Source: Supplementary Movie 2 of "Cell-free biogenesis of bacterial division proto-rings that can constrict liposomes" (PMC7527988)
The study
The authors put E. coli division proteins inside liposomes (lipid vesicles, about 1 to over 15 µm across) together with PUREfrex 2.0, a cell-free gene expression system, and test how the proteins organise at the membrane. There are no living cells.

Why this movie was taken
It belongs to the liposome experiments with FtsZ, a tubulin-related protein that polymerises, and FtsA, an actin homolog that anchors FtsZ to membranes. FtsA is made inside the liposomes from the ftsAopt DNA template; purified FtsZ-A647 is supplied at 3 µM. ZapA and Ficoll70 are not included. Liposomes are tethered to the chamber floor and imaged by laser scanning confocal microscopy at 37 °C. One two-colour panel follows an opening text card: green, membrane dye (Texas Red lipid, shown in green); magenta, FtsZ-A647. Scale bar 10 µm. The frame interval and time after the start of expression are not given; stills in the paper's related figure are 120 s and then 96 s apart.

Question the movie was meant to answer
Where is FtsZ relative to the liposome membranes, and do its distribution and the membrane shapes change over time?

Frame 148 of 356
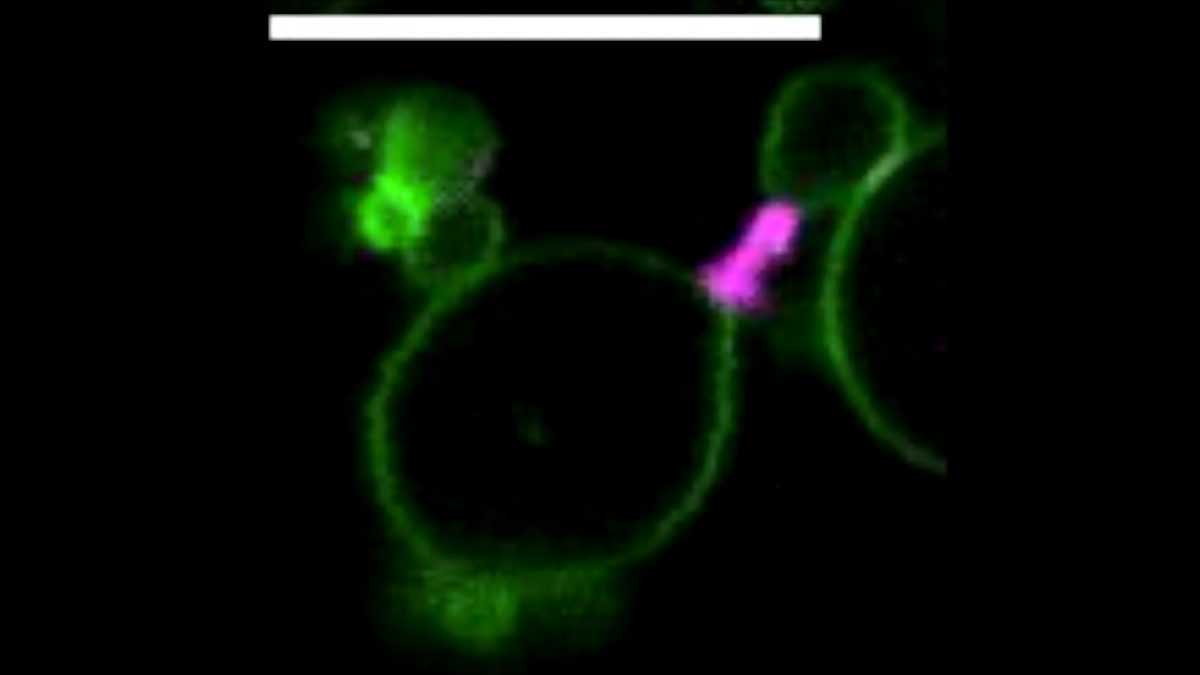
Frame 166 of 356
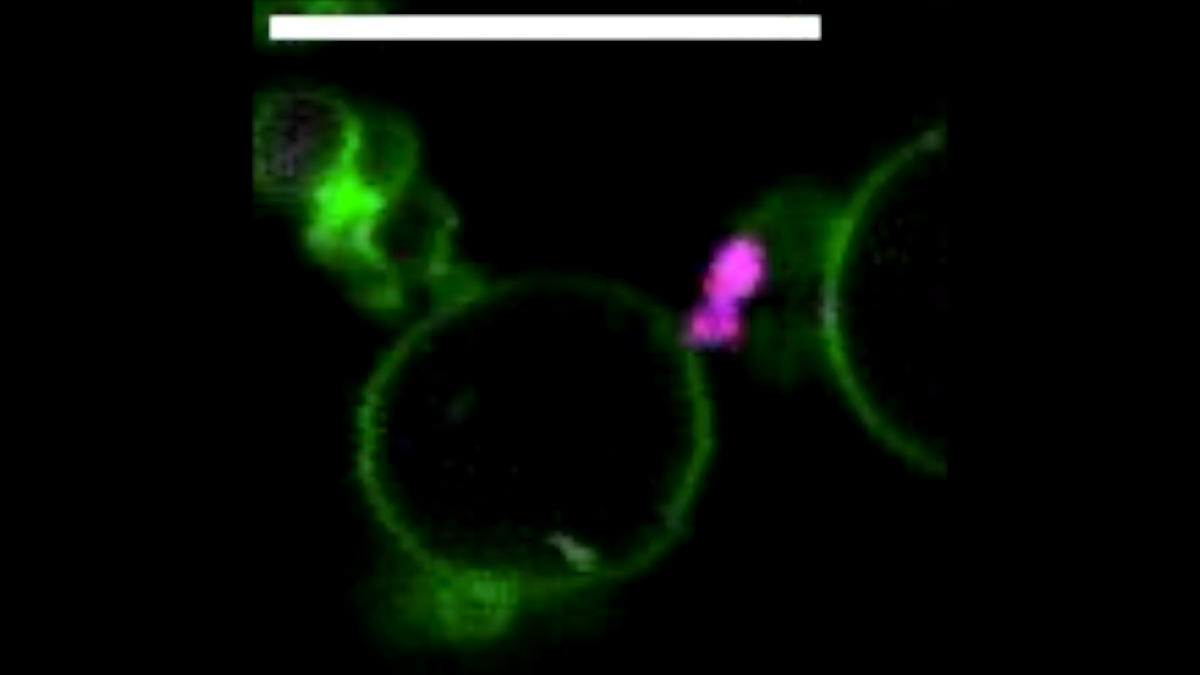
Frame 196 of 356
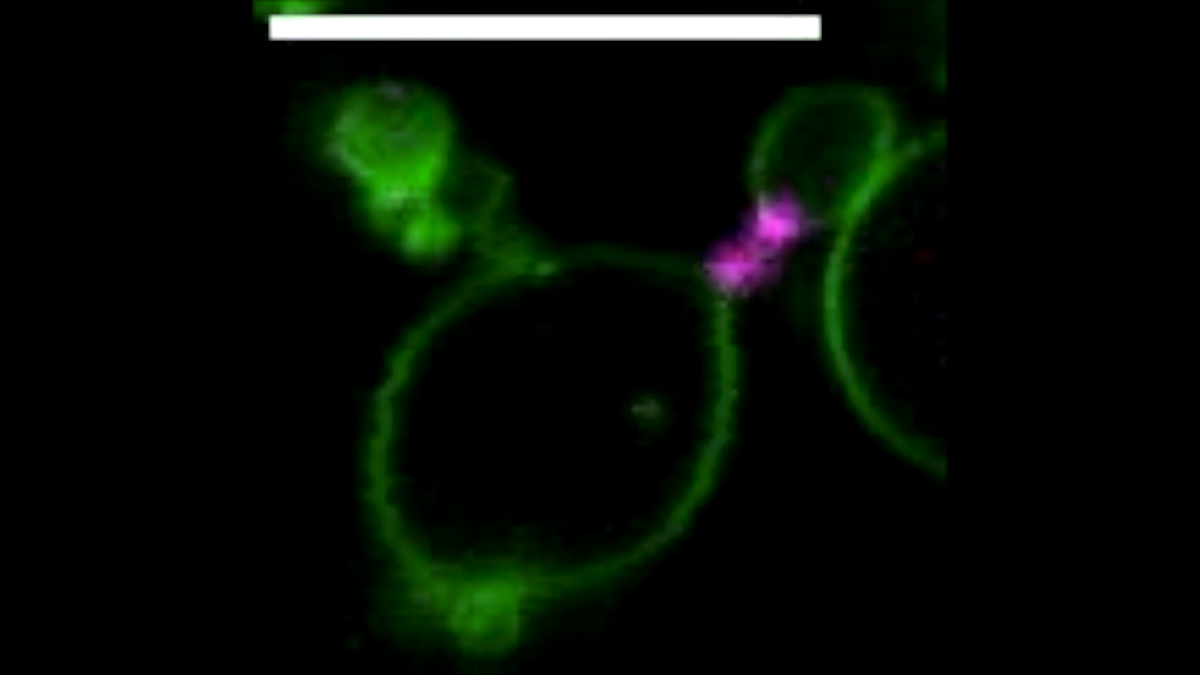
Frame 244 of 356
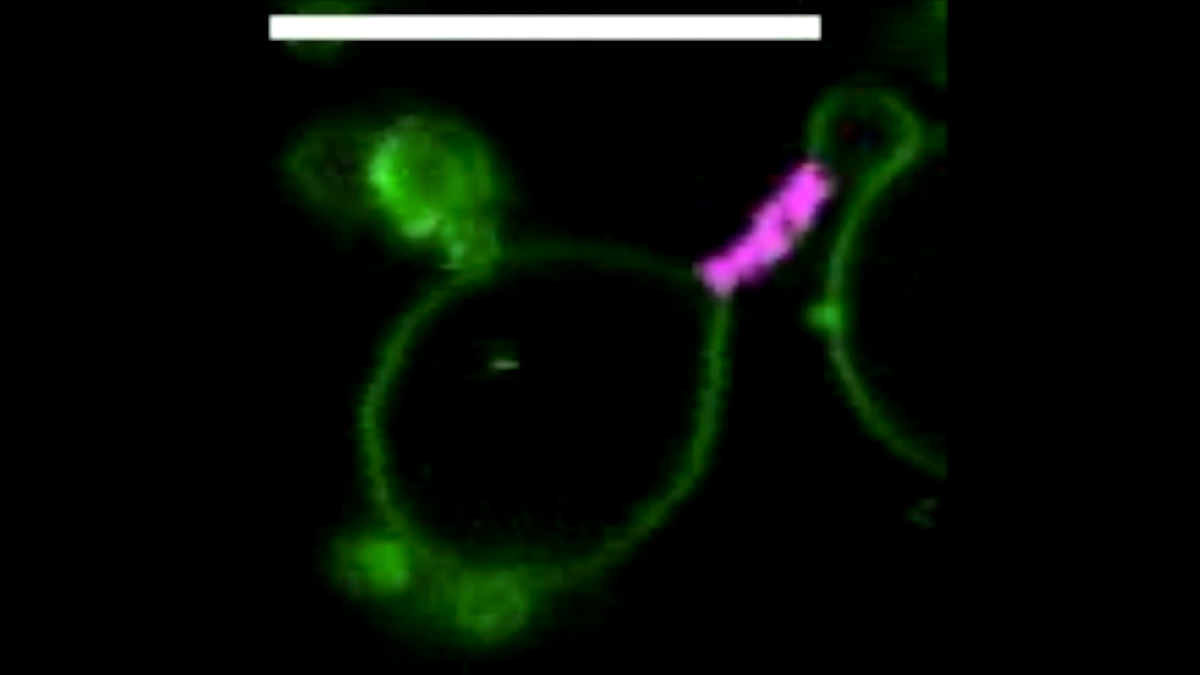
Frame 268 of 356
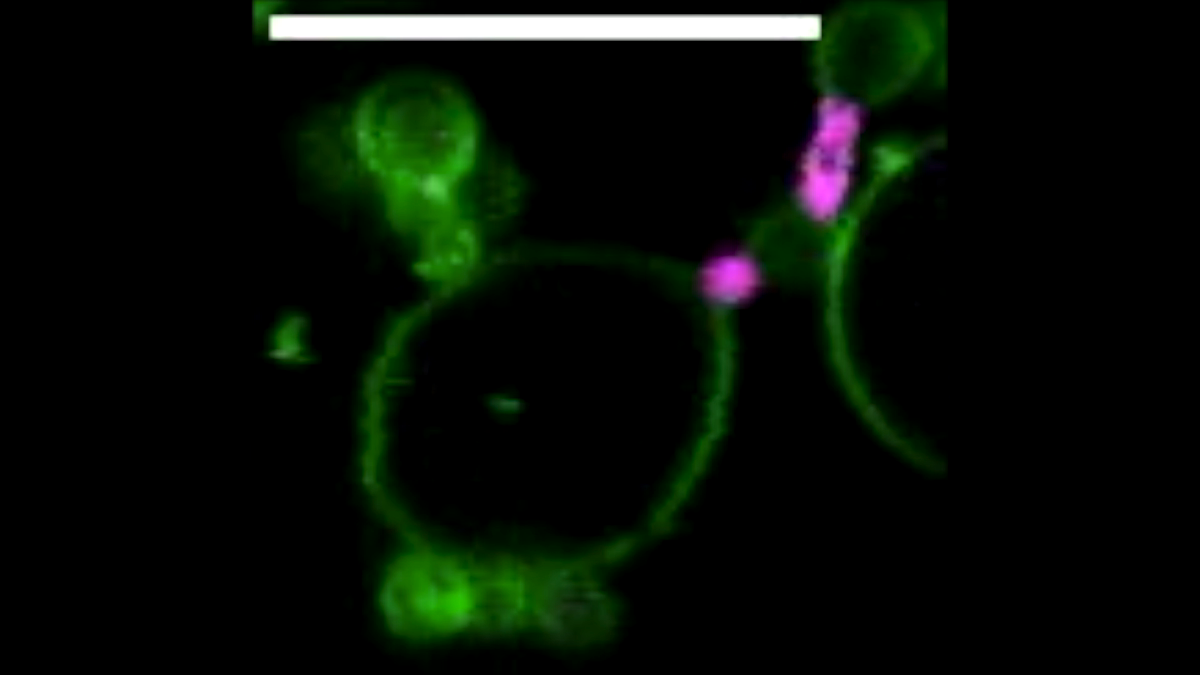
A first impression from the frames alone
The small neighbour looks smaller once the FtsZ rod becomes long. Seen: when its rim is in focus, the neighbour is roughly 2.5 µm wide at frames 88, 124, 148 and 196, but only about 2 µm wide at frames 211, 241-244, 334 and 352 (rough measurements from the contact sheets). The drop falls in the same interval as the rod's change from about 2 to over 3 µm, and it persists. My earlier notes missed this. Inference: the neighbour may be the terminal bulb of a continuous chain, with its membrane drawn into the FtsZ-lined tube. For spheres, shrinking from 2.5 to 2 µm frees about 7 µm² of membrane. An extra 1-1.6 µm of tube 0.7 µm wide needs about 2-4 µm², and a 1.6 µm sphere needs about 8 µm², so the areas are of the right order. A bulb that shrinks must also lose volume, through the tube or by leakage. The main alternative is an off-equator section, because the neighbour also moves and blurs.

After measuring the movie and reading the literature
Tip bulb abruptly smaller as FtsZ tube lengthens
In one liposome, the membrane bulb at the end of an FtsZ-coated tube becomes about a quarter narrower between two consecutive images and stays so, just as the tube lengthens and a second small bleb disappears; whether membrane really flowed from bulb to tube was not tested.

A mother liposome carries an outward tube coated with FtsZ, and a small membrane bulb sits at the tube's far end. The first reader noticed that the bulb looks smaller later. In this one bulb it does. I could trace it in 31 of 45 distinct images. Well-focused images give 2.42 µm (2.32-2.60, n=10) up to frame 196 and 1.79 µm (1.60-2.06, n=11) from frame 202, with no overlap. It is one step between consecutive images, and 18 of 18 later sections stay small.

What is missing comes first: no z-stack, no lipid bleaching and no unbroken tracking exist, so the cause is untested. The coupling the reader proposed also failed the one test available. In frames 106-118 the rod assembly was already 2.7-3.2 µm long with a full-size bulb, the bulb did not recover when the rod split, and neither phase shows a reliable negative correlation.

Could the plane simply have missed the bulb's equator? Of 13 profiled late images, five are blurred and tell nothing. Eight are as sharp as early ones, and six of those have rims narrower on the inside than a simulated off-centre cut predicts; two are marginal. The early images that measure small are visibly blurred. So an off-centre cut is unlikely but not excluded.

The bulb probably belongs to a continuous chain: the paper's membrane-only stills show dye along the tube into it. The rod lengthens from 2.16 to 3.10 µm at the same step. But for spheres the bulb loses about 8 µm², while the extra tube needs 2-4 µm² (a check and inference). The rest is unaccounted for, and the mother's size is too noisy to show it. A second bleb, about 1.7 x 1.4 µm at frame 190, vanishes from the cleft by 196-202. It could have fed the tube, or the two blebs could have rearranged so that a different vesicle is seen at the tip.

The paper displays the size difference in Fig. 3e without comment and speaks of growing vesicles. Supplementary Figs. 13-15 are static. Stated times do not match image spacing, and figure and movie scale bars differ about 1.24-fold, so only ratios are safe. The nearest other paper opened follows FtsZ on pulled tubes, without an end bulb. Membrane exchange between joined tubes and vesicles is established physics. What is left is one event: a lead, not a mechanism.

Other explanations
1. Vesicle swap, fusion or two-bleb rearrangement (~28%). For: the bulb leaves focus in 154-178 and at 190, the lost cleft bleb is about the size of the later bulb, small membrane pieces lie beside the bulb at 208 and 220. Against: a bulb sits at the same rod tip against the same right vesicle at 196 and 202, one image apart. Not excluded.

2. Off-equator section (~12%). For: single plane, moving bulb, 5 of 13 profiled late images blurred, 2 more marginal, thin-section simulations partly overlap. Against: 18 of 18 later sections <=2.06 µm; 6 of 8 sharp late profiles are narrower on the inner flank than an off-centre cut predicts.

3. Constant-area shape change, e.g. elongation in z or flattening on the right vesicle (~7%). For: early outlines at 88 and 112 are somewhat elongated (fit rms 0.10-0.11 µm). Against: late outlines are circular (rms 0.02-0.03 at 244, 346, 352). Not excluded by one plane.

4. Fitting or display artefact (~3%): same step with two gates, with a second measure and by eye.

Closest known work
Nearest opened: PMC7527988 (source). Same object; reports necks, splitting rings and growing vesicles. Left as new: the abrupt, lasting decrease of the end bulb (1 event).

PMC8175707 (opened by passages): FtsZ on lipid tubes pulled from giant vesicles; FtsZ enters the tube, coils and compresses it; necks form outward on deflated vesicles. Same: FtsZ-coated tube joined to a vesicle. Differs: tube pulled by tweezers, no followed end bulb.
PMC9569390 (opened by passages): ring contraction and necks in vesicles; no bulb loss in passages found. 
PMC4383033 (opened by passages): cryo-EM of FtsZ/FtsA constrictions, static.
PMC6823393 (opened by passages): Min-driven liposome deformation.
Not opened: PMC11214096 and PMC10859933 (search openings only), vesicle-tube remodelling and area regulation without FtsZ. Cabre 2013 (FtsZ/ZipA-induced vesicle shrinkage) and Christ 2021 (opening and closing necks) are known only as references; not found or not read, so untested and possibly closer.

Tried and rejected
Continuous coupling of bulb size to rod length: not supported within either phase. 
Field-wide focus shift: the mother's diameter does not fall at the step. 
Mother area balance: too noisy. 
First rod-length measure picked up other FtsZ, replaced by a check. 
Individually unreliable fits: 100, 130, 136, 220, 286 and bar- or edge-clipped 262, 310, 328. 
Rim-sharpness claim narrowed: only 6 of 13 profiled late images speak against an off-centre cut. 
Splice or repeated images: none.

